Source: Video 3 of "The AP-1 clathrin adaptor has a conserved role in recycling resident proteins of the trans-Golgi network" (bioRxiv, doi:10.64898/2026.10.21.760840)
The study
The authors knock out the µ1A subunit of AP-1 in human RPE-1 cells (retinal pigment epithelium line) and test what AP-1 does in membrane traffic at the Golgi.

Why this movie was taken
It follows a transmembrane secretory cargo in living cells with and without µ1A. The cargo is transferrin receptor (TfR) tagged with mScarlet and a streptavidin-binding peptide, which holds it in the ER until biotin is added (RUSH system). Cells were pretreated with cycloheximide to stop new protein synthesis. TfR is magenta; the Golgi marker GalNAc-T2-HaloTag, labelled with a far-red dye, is green; overlap looks white. The movie has two consecutive parts, a wild-type cell and then a µ1A knockout cell; a title card opens the first. Each frame is an average projection of a confocal z-stack, 60 s apart, with a printed clock reaching 29:00 (min:s) in the last frame. The scale bar is probably 5 µm, as in the companion videos.

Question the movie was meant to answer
How does the distribution of TfR relative to the Golgi marker change over time after biotin addition, and does it differ between the two cells?

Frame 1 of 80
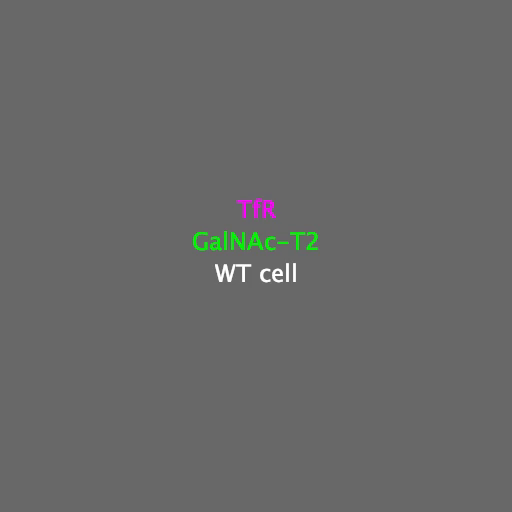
A human RPE-1 cell moves its newly made membrane proteins from the ER through the Golgi stack to the trans-Golgi network, where carriers take them to endosomes or the plasma membrane. TfR, a single-pass protein that imports iron-loaded transferrin, takes this route and afterwards cycles between the surface and endosomes. Here a streptavidin hook holds tagged TfR in the ER through its binding peptide; biotin outcompetes that peptide, so the cargo leaves as one synchronous wave, and cycloheximide keeps new synthesis from refilling the ER behind it. GalNAc-T2, a resident glycosylation enzyme of the Golgi cisternae, marks the stack that the wave must enter and leave.

AP-1 is a four-subunit clathrin adaptor on trans-Golgi and endosomal membranes. Its µ1A subunit recognises tyrosine-based sorting signals, and TfR carries one (YTRF) in its cytosolic tail. Losing µ1A could therefore slow TfR's exit from the Golgi, redirect it, or disturb retrieval that keeps Golgi enzymes in place; it could also change little if other carriers suffice.

No cell is visible yet: this card only announces the wild-type cell, the reference for the knockout. TfR is expected to start in the ER, but the state of both proteins remains to be seen.

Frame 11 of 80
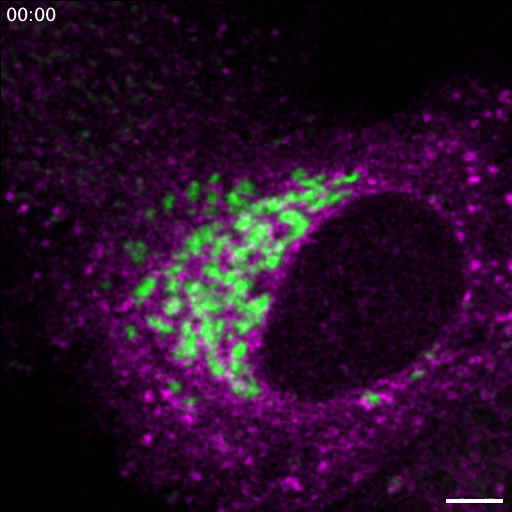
At the start of the clock, the wild-type cell still holds most of its TfR in the ER. The receptor forms a fine mesh through the cytoplasm and a thin rim along the nuclear envelope, which is continuous with the ER, so the hook has largely done its job. GalNAc-T2 marks a Golgi ribbon of short, closely packed stacks against one side of the nucleus, the usual juxtanuclear position set by microtubules and dynein. Two or three small GalNAc-T2 elements lie apart from it along the far side of the nucleus, so a little Golgi membrane sits outside the ribbon from the outset.

Most stacks carry little TfR above the surrounding ER, though some show partial overlap. That may be the first cargo arriving, or ER lying above and below the Golgi, which a projection adds together. TfR also sits in scattered bright spots away from the Golgi. These could be ER exit sites and ER-to-Golgi intermediates loading cargo, or endosomes holding receptor that escaped the hook earlier; only spots that flow into the Golgi would support the first reading.

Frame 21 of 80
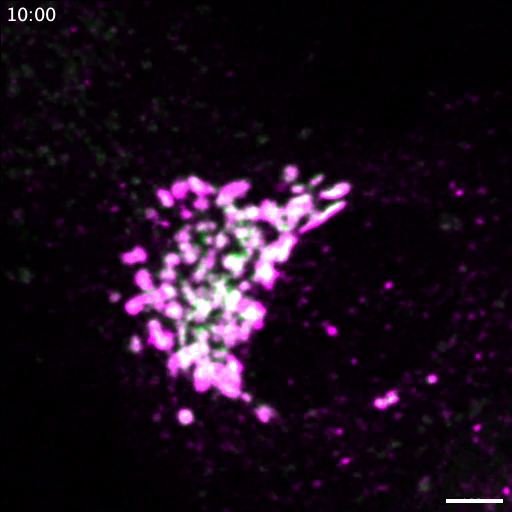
The ER empties its TfR into the Golgi in one fast wave. By 2 min TfR lies on many GalNAc-T2 stacks, while scattered spots stand out from the fading ER mesh. By 5 min the ribbon is heavily loaded, and by 7 to 8 min the ER mesh and nuclear rim are nearly gone; little changes after that. The small GalNAc-T2 elements across the nucleus fill with TfR too, so they receive cargo locally. Because the spots thin out as the Golgi fills, many were probably ER exit sites and ER-to-Golgi carriers. At 2 to 4 min some TfR also runs in straight threads, up to about 7 µm long over the nucleus, so some early carriers are probably tubular, although carriers moving during a z-stack would also draw out into lines.

TfR and GalNAc-T2 do not overlap evenly. The outer stacks become rich in TfR, and some elongated ones carry it along one edge of the enzyme. That suggests cargo in different cisternae from GalNAc-T2, either entering on the cis side or already reaching the trans-Golgi network; without markers for those faces, the movie cannot say which. The ribbon still holds its load, so substantial export is not yet evident at 10 min.

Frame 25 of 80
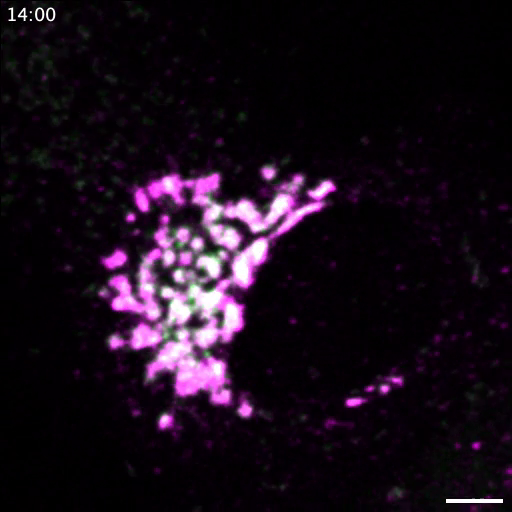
The wild-type Golgi is now in a holding phase: the ER has delivered nearly all of its TfR, and the receptor stays in the ribbon with no obvious net loss from 10 to 14 min. Scattered TfR spots outside the ribbon, especially those over the nucleus, become fewer. That fits late ER-to-Golgi carriers finishing their delivery, and argues against a burst of post-Golgi carriers, although small or fast ones could escape this sampling and modest export could hide in the bright Golgi signal.

Inside the ribbon, fewer GalNAc-T2 patches lack TfR, so cargo has probably spread further through the enzyme-containing cisternae. Outer elements remain TfR-rich, and the thin one along the nuclear edge shifts toward TfR. Cargo may be moving past the enzyme toward the trans side there, but stack rotation could look similar. On the far side of the nucleus, the largest of the outlying TfR-loaded elements changes from a compact rod to a short row of spots in the last minute. The row carries GalNAc-T2, so it is an isolated Golgi element stretching or breaking up, rather than a file of carriers.

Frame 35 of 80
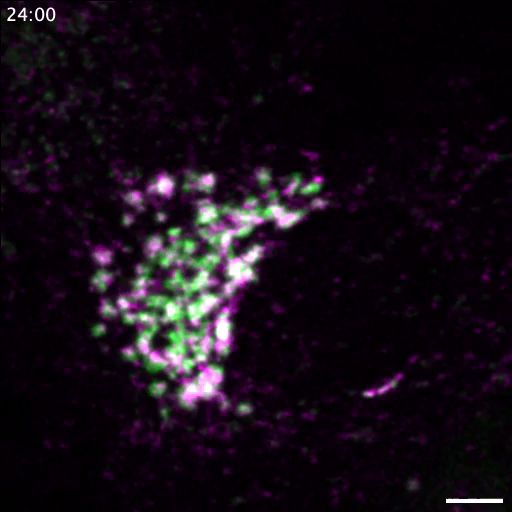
The wild-type Golgi switches from holding TfR to exporting it. At 16 to 17 min, fine TfR threads and specks appear around the ribbon. From 19 min its stacks lose TfR visibly, and by 24 min GalNAc-T2 dominates many inner ones while TfR specks are scattered through the cytoplasm and over the nucleus. A faint TfR haze also starts to return to the cell margins, which had gone dark as the ER emptied. Bleaching alone would not add specks or haze, so they are probably post-Golgi carriers, plus endosomes or plasma membrane that has received cargo.

GalNAc-T2 stays in the ribbon, so cargo is sorted away from the resident enzyme. Emptying is uneven: inner stacks clear first, while elements along the nuclear edge and a cluster at one end of the ribbon keep more TfR. Those may have loaded more or export more slowly. Whether AP-1 drives this exit cannot be judged from the wild type alone.

The isolated Golgi element across the nucleus persists for these ten minutes as a thin line of GalNAc-T2 and TfR, and still holds cargo while the inner ribbon empties.

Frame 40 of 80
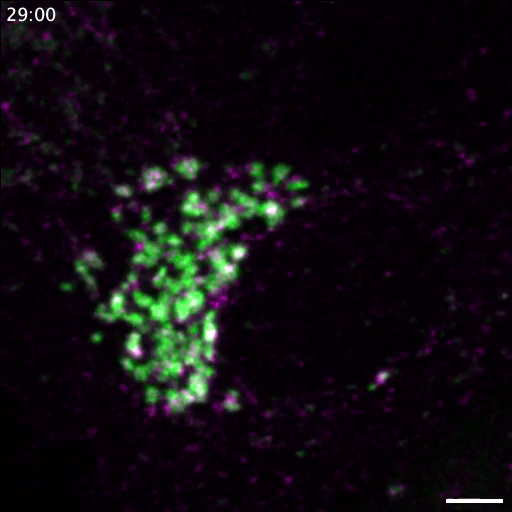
The wild-type Golgi goes on exporting TfR until GalNAc-T2 dominates nearly the whole ribbon. The late elements clear too: between 26 and 29 min the cluster at one end of the ribbon and most stacks along the nuclear edge lose their TfR excess, so their export was delayed, not blocked. The ribbon is depleted rather than empty: its TfR is down to about a third of the displayed peak, and proportionally lower still if the clipped peak is allowed for. A few compact spots keep both proteins, and small TfR patches lie between enzyme-rich stacks; these could be trans-Golgi network still loading carriers or nearby endosomes.

As the ribbon empties, discrete TfR specks do not accumulate strongly, but a faint diffuse signal goes on rising in the thin margins of the cell. That is what receptor reaching the plasma membrane and spreading there would look like, though the movie has no surface marker. mScarlet bleaching may deepen the apparent Golgi loss.

The isolated Golgi element across the nucleus contracts to a compact spot whose one end now shows GalNAc-T2 without TfR, so it is emptying as well.

The wild-type baseline is therefore filling by 5 to 8 min, visible export from 16 to 19 min, and loss of about two-thirds of the ribbon's TfR by 29 min.

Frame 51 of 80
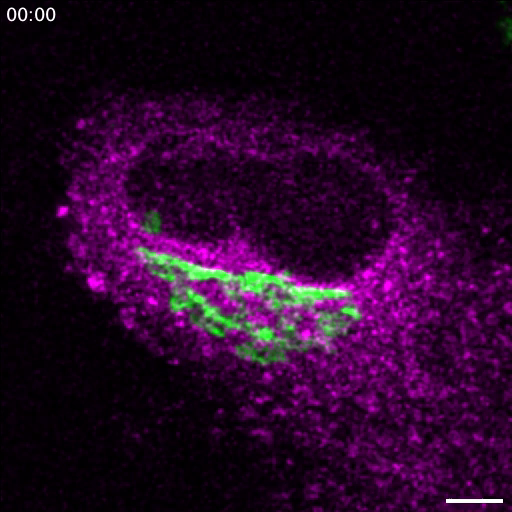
The movie now turns to the µ1A knockout cell, a different cell with its clock back at 00:00, so differences from the emptied wild-type Golgi are not changes over time. Without µ1A, this cell still makes TfR and retains most of it in the ER: the receptor fills a cytoplasmic mesh and outlines the nucleus. The knockout therefore starts from much the same loaded state as the wild type.

GalNAc-T2 remains concentrated in a juxtanuclear ribbon, so losing µ1A has not grossly dispersed this enzyme, though subtler retrieval defects could be missed. The ribbon looks longer and more continuous than the wild type's short stacks, but with one cell each this may be ordinary variation or orientation.

Most of the ribbon carries little TfR. The overlap along its nuclear edge is probably adjacent ER or nuclear envelope, though early cargo is possible. Bright TfR spots near the cell edge could be ER exit sites or endosomes holding escaped receptor.

The test is whether this Golgi fills by 5 to 8 min and exports from 16 to 19 min.

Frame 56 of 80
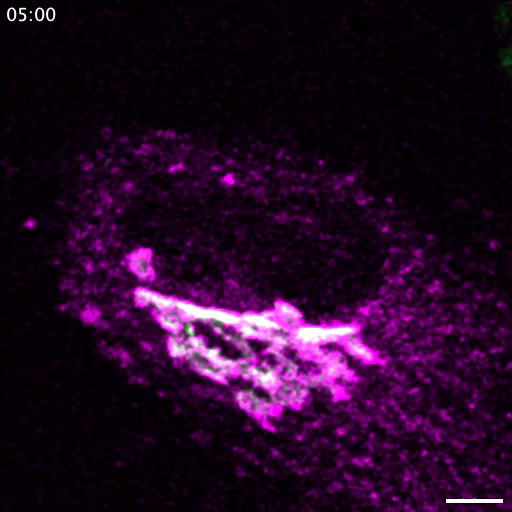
Without µ1A, this cell still sends TfR from the ER to the Golgi in a fast wave, and its ribbon fills on much the same schedule as the wild type. Between 1 and 2 min the receptor builds up along the nuclear edge of the ribbon and on some inner stacks. By 3 min it lies on most GalNAc-T2 elements, and by 5 min the ribbon is heavily loaded. This is expected, because COPII coats, not AP-1, drive ER exit.

The isolated GalNAc-T2 element beside the nucleus fills too, from about 2 min, so it probably receives ER carriers locally. Because the nuclear edge loads so early, the overlap there at time zero may have included first cargo.

By 5 min TfR borders many enzyme-rich patches and exceeds GalNAc-T2 at one end of the ribbon, again suggesting different cisternae. The ER is only partly emptied: most of the mesh signal remains on the far side of the nucleus and in the broad cytoplasm, where the wild type had lost about half by this time. Delivery is unfinished, and export, where AP-1 might matter, is still untested.

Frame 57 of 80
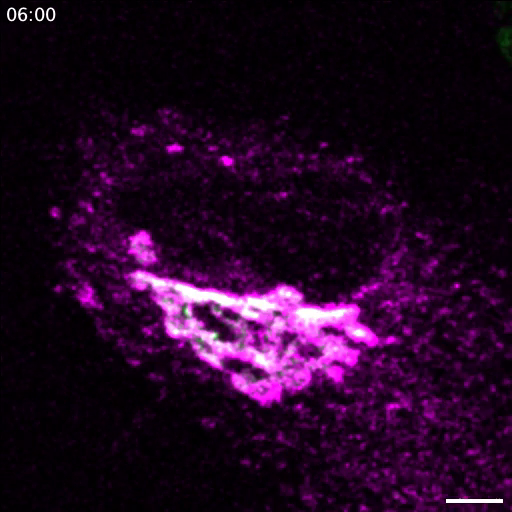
The µ1A knockout Golgi is still filling, and the ER is still supplying it. Between 5 and 6 min TfR rises across the ribbon, most clearly on the outer stacks farthest from the nucleus, where rounded elements that had TfR around a GalNAc-T2-rich centre now carry it across most of their area. Only a few small enzyme-rich patches remain poor in TfR. Cargo has probably spread into more of the enzyme-containing cisternae, as in the wild type, although stacks tilting in the projection could also blur the two signals together.

The ER mesh thins further around the nucleus but persists in the broad cytoplasm beyond the ribbon, perhaps because cargo there has farther to travel. A few bright TfR spots on the far side of the nucleus persist, which suits stable exit sites or endosomes better than carriers in transit.

Filling therefore stays close to the wild-type timetable, and no net export is visible yet.

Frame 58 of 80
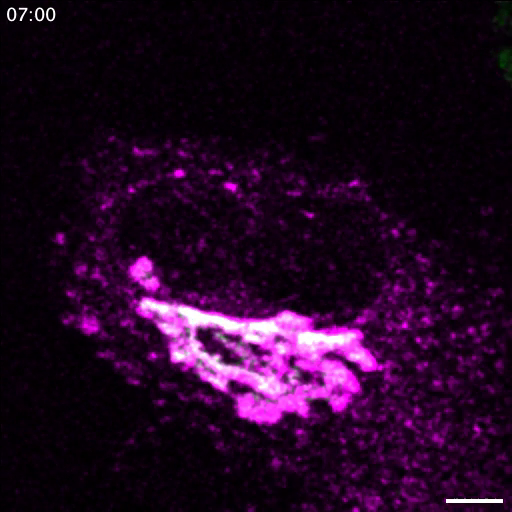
The µ1A knockout Golgi has taken up most of its load. Between 6 and 7 min TfR rises further, most clearly on the outer stacks and the isolated element beside the nucleus. There TfR now outweighs GalNAc-T2 across areas where an enzyme-rich centre was still visible a minute ago, and the last small enzyme-rich patches inside the ribbon become faint or mixed. Cargo is probably still arriving and spreading through the cisternae faster than it leaves. The nuclear edge stays rich in both proteins, but its signal is near display saturation, so further filling or a small loss there would not show.

The ER mesh in the broad cytoplasm is breaking into dim specks, but more than half of the ER signal on the far side of the nucleus remains, whereas the wild-type ER was down to about a quarter by now. Supply therefore continues longer in this cell. The bright spots on the far side of the nucleus keep their places relative to it while the whole cell shifts, again favouring stable exit sites or endosomes over carriers in transit.

The bulk of loading thus falls close to the wild-type 5 to 8 min, with some cargo still to come; export remains untested.

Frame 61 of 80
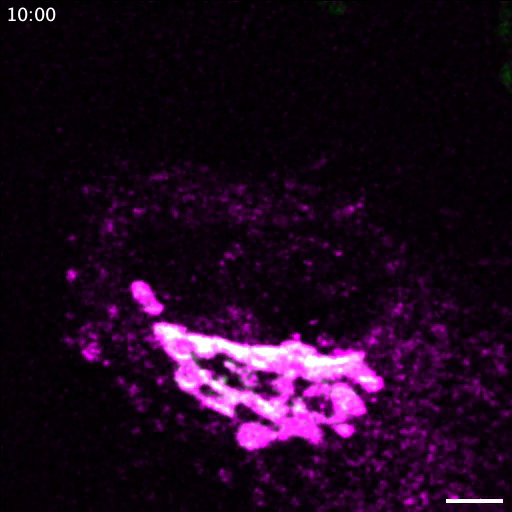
The µ1A knockout Golgi passes from fast loading into holding, while its ER still tops it up a little. Between 7 and 10 min the perinuclear mesh and the specks in the broad cytoplasm dim further, but over two-fifths of the starting ER signal remains on the far side of the nucleus, more than twice the wild-type fraction at this time. The ribbon and the isolated element beside the nucleus stay heavily loaded with TfR. No threads or burst of specks leave the stacks, so export is not evident, although signal near display saturation could hide a modest loss. The slow tail of ER supply may be ordinary variation between cells or a heavier cargo load; it does mean this Golgi goes on receiving TfR later than the wild type did.

The bright spots on the far side of the nucleus fade by 9 to 10 min, as the ER empties. That now favours exit sites finishing their cargo over the long-lived endosomes I had left open.

Inside the ribbon, dark gaps widen between stacks and some outer elements look rounder and smoother, still with TfR outweighing GalNAc-T2. Cargo may be concentrating in swollen cisternae or trans-Golgi membranes, but stack rearrangement could look the same. The AP-1 test is still ahead, from 16 to 19 min.

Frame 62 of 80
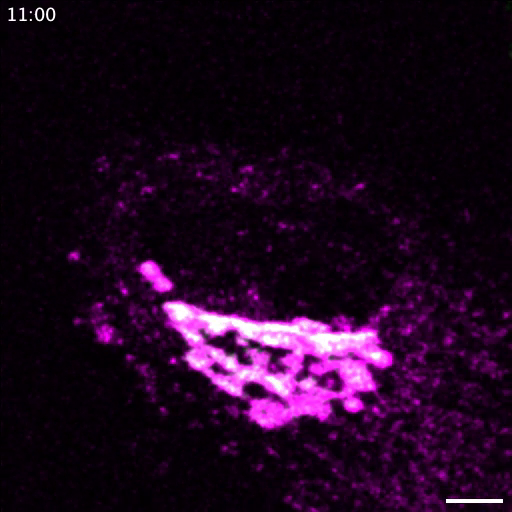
The µ1A knockout Golgi holds its TfR through this minute, with no clear net export. The ribbon and the isolated element beside the nucleus stay heavily loaded, and GalNAc-T2 still overlaps TfR most strongly along the nuclear edge. The wild type was holding at 11 min too, so this does not yet bear on AP-1.

The stacks mostly keep their arrangement as the cell drifts, but individual elements reshape. The smooth, rounded outer element becomes more irregular, and the ring-like outline near one tip of the ribbon is less distinct. That weakens my suggestion of swollen cisternae and favours stacks tilting or rearranging. The isolated element shows a clearer waist between two lobes, perhaps two small stacks lying end to end; fission is not shown.

Dim TfR specks persist in the broad cytoplasm and around the nucleus without an obvious burst near the ribbon. They are probably residual ER, late carriers or endosomes, though slight early export could hide among them.

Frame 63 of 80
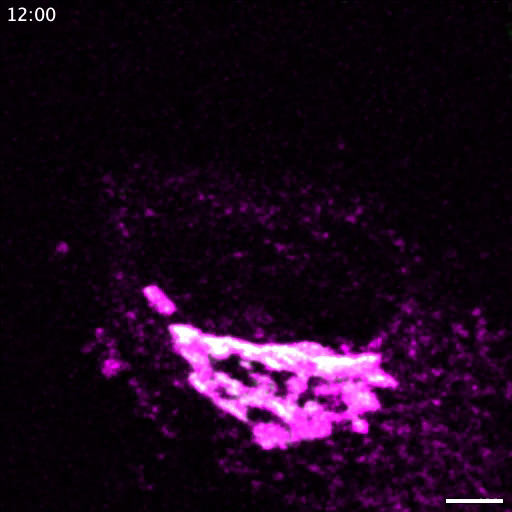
The µ1A knockout Golgi keeps holding its TfR, with no clear net export by 12 min. The ribbon and the isolated element beside the nucleus stay heavily loaded as the cell drifts, and TfR still outweighs GalNAc-T2 on the outer stacks, while the two overlap most along the nuclear edge. The wild type was also holding at this time, so AP-1 remains untested.

The isolated element loses its waist and becomes a smooth, short rod. That argues against ongoing fission and weakens my suggestion of two stacks end to end; one flexible or tilting mini-stack explains both shapes. The ribbon's gaps and outer elements change outline in similarly small ways, as expected from stacks that move and rearrange while staying connected or closely packed.

Some of the brighter specks on the far side of the nucleus dim, while those in the broad cytoplasm persist without an obvious increase. Residual ER, late carriers and endosomes remain possible sources, and slight export could still hide among them.

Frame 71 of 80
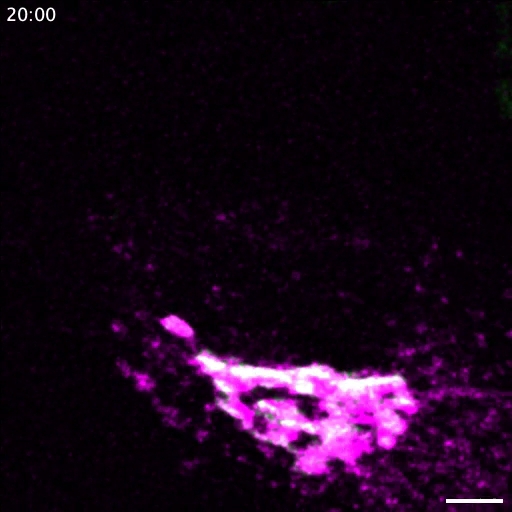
The µ1A knockout Golgi still holds most of its TfR at 20 min, when the wild type had been visibly emptying since 19 min. This first divergence fits a role for AP-1 in TfR exit. However, this is one cell per genotype, and the knockout ribbon is so bright that a heavier load or display saturation could hide some loss.

Inside the ribbon, cargo and enzyme separate. From about 15 to 17 min, small GalNAc-T2-rich fringes and inner patches emerge, while neighbouring areas become almost purely TfR. Cargo is probably leaving the enzyme-containing cisternae and accumulating in trans-Golgi membranes, so the delay may lie at exit rather than transit through the stack; no trans-Golgi marker tests this.

Export may not be abolished: at 20 min a thin TfR thread extends from one ribbon end into the broad cytoplasm, possibly a tubular carrier. Yet cytoplasmic specks do not increase, and those across the nucleus dim. The isolated element also stays TfR-rich.

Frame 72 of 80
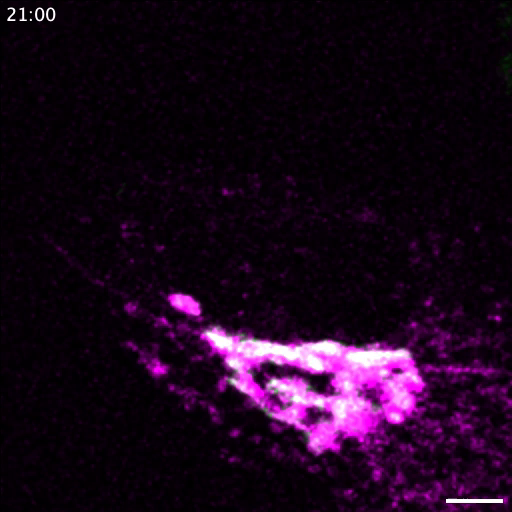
The µ1A knockout Golgi keeps most of its TfR at 21 min, while fine TfR threads lie beside it. The thread at one ribbon end, at least 7 to 8 µm long and slightly beaded, runs out of view and keeps its place relative to the ribbon as the cell drifts. A single free carrier, which typically moves about a micrometre per second, would have left within a minute. This is more probably a tubule still attached to the Golgi, or successive carriers following one microtubule. A second, fainter thread about 10 µm long now lies beyond the isolated element, pointing away from it, though no connection is visible. It projects past the outermost TfR spots on the side the cell has been moving away from, so it could be a carrier track in thin cytoplasm or a retraction fibre of plasma membrane.

Some TfR may therefore be leaving without µ1A, but too slowly to empty the stacks visibly. Whether the ribbon-end thread is a slower export route or a tubule that fails to detach cannot be told at one frame a minute; the wild-type cell made threads around its Golgi too, so threads alone are not a knockout trait. Specks look denser in the broad cytoplasm, but drift has brought more of it into view. The stacks' enzyme-rich fringes and TfR-rich neighbours persist, so the delay relative to wild type continues.

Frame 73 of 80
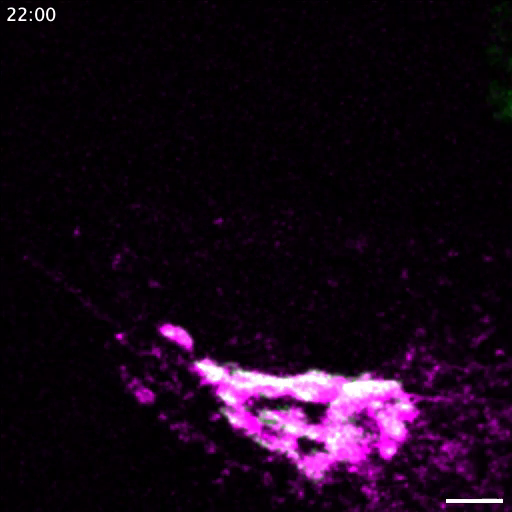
The µ1A knockout Golgi still retains most of its TfR at 22 min, but its inner stacks show enzyme and cargo separating a little further. One inner stack has a larger GalNAc-T2-rich patch, and enzyme-rich fringes line the gaps beside it, while adjacent membranes stay strongly TfR-rich. Cargo has probably moved out of these cisternae into neighbouring trans-Golgi membranes, or partly left; stack tilt could contribute. The nuclear edge and outer elements stay heavily loaded, so the delay relative to wild type continues.

The thread at the ribbon end fades and thins but keeps its attachment site. Cargo may have drained along it or the tubule may have left focus; detachment is not shown. The thread beyond the isolated element also keeps its place relative to the cell, favouring a lasting tubule, track or retraction fibre over one passing carrier.

A neighbouring cell's GalNAc-T2-marked Golgi, which has lain at the edge of the field since the start, now shows more of itself and carries no evident TfR. It showed none at time zero either, so that cell probably does not express the cargo and says nothing about export.

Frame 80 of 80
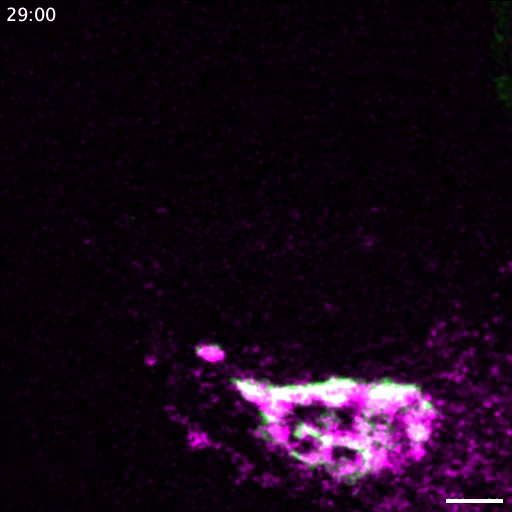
The µ1A knockout Golgi loses TfR, but slowly and incompletely. The loss is slight from about 20 to 22 min and steepens after 27 min: GalNAc-T2 stands out on more inner stacks, and by 28 to 29 min it also fringes the nuclear edge and the outermost stacks. Differential bleaching or stack tilt could contribute. TfR signal in the broad cytoplasm beside the ribbon rises by about a quarter, so some of it is probably post-Golgi carriers, endosomes or surface receiving cargo. Both earlier threads are gone by 23 min, but a new beaded one reaches out from the outermost stacks at 26 min and a faint one returns beyond the isolated element at 28 min. Thread formation is therefore intermittent, not a set of permanently stuck tubules.

Yet most of the ribbon and the isolated element remain TfR-loaded at 29 min, with the displayed TfR still above four-fifths of its clipped peak, when the wild-type ribbon was down to about a third. The ribbons filled alike, placing the main difference after Golgi entry, although this cell's longer ER supply may add a little to the retention. AP-1 therefore probably speeds TfR exit. It could sort TfR into carriers, but single-vesicle work in HeLa cells finds AP-1 taking up its cargo only about 30 min after ER exit and favours retrieval to the trans-Golgi network [PMC10996651], so loss of recycled export machinery is at least as likely. One cell per genotype, unequal brightness and saturation limit the comparison.

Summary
RPE-1 cells send newly made TfR from the ER through the Golgi stack and on in post-Golgi carriers; biotin release makes this one wave, read against the resident enzyme GalNAc-T2. In the wild-type cell, TfR fills an ER mesh at time zero, reaches many Golgi stacks by 2 min and loads the ribbon by 5 to 8 min, including small Golgi elements lying apart across the nucleus. The ribbon then holds its load. Fine TfR threads and specks appear at 16 to 17 min, stacks visibly lose TfR from 19 min while a faint haze spreads to the cell margins, and by 29 min GalNAc-T2 dominates nearly the whole ribbon, which keeps about a third of its displayed peak TfR.

The µ1A knockout cell fills its Golgi on much the same schedule, so ER exit and Golgi entry do not require µ1A here, although this cell's ER empties with a longer tail, to about 15 min. It then holds TfR far longer. Enzyme and cargo partly separate from 15 to 17 min, threads appear from 20 to 22 min, and loss is slight from 20 to 22 min and steeper after 27 min, yet most of the ribbon remains loaded at 29 min.

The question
In both cells TfR moves from the ER onto the Golgi within minutes; they differ afterwards. The wild-type Golgi visibly loses its TfR from about 19 min and by 29 min has lost about two-thirds of the displayed signal, whereas the knockout Golgi keeps over four-fifths. Similar filling shows in frames 11 to 21 and 51 to 58, wild-type loss in frames 35 and 40, and knockout retention in frames 71 and 80.

The movie answers clearly for these two cells, but only partly for AP-1 in general: each genotype has one cell, the knockout signal is brighter and near saturation, and no rescue is shown. The study's companion export movie (Video 4) shows the same direction in two other cells: after the non-Golgi pool is bleached, displayed Golgi TfR halves in about 8 min in the wild type and about 15 min in the knockout. Export without µ1A is thus slowed, not blocked. The movie does not distinguish direct sorting by AP-1 from indirect effects; work in HeLa cells that places AP-1 mainly in retrieval to the trans-Golgi network [PMC10996651] makes an indirect route plausible.

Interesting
First, the wild-type Golgi holds TfR for about eight minutes before visible export. Cargo may need to cross the stack before it can leave, though late ER input or saturation could hide earlier export. I am moderately sure of the pause. Unsaturated TfR measurements with cis- and trans-Golgi markers would test it.

Second, the knockout Golgi forms enzyme-rich fringes beside TfR-rich membrane while most cargo stays. Cargo may wait in the trans-Golgi network. I am moderately sure of the separation and less sure of its cause; stack tilt or channel misalignment could contribute. Super-resolution with a TGN marker and registration beads would test it.

Third, the knockout shows threads of about 8 to 10 µm that last two to three minutes, vanish by 23 min and are followed by others at 26 and 28 min. The ones touching the ribbon may be AP-1-independent tubular carriers or tubules slow to detach; the one beyond the isolated element could be a retraction fibre. The wild type makes threads too, during ER-to-Golgi transport at 2 to 4 min and at export, so a knockout-specific effect is unproven and my confidence is low. Imaging at one frame per second with clathrin, membrane and microtubule labels, plus µ1A rescue across many cells, would separate these.

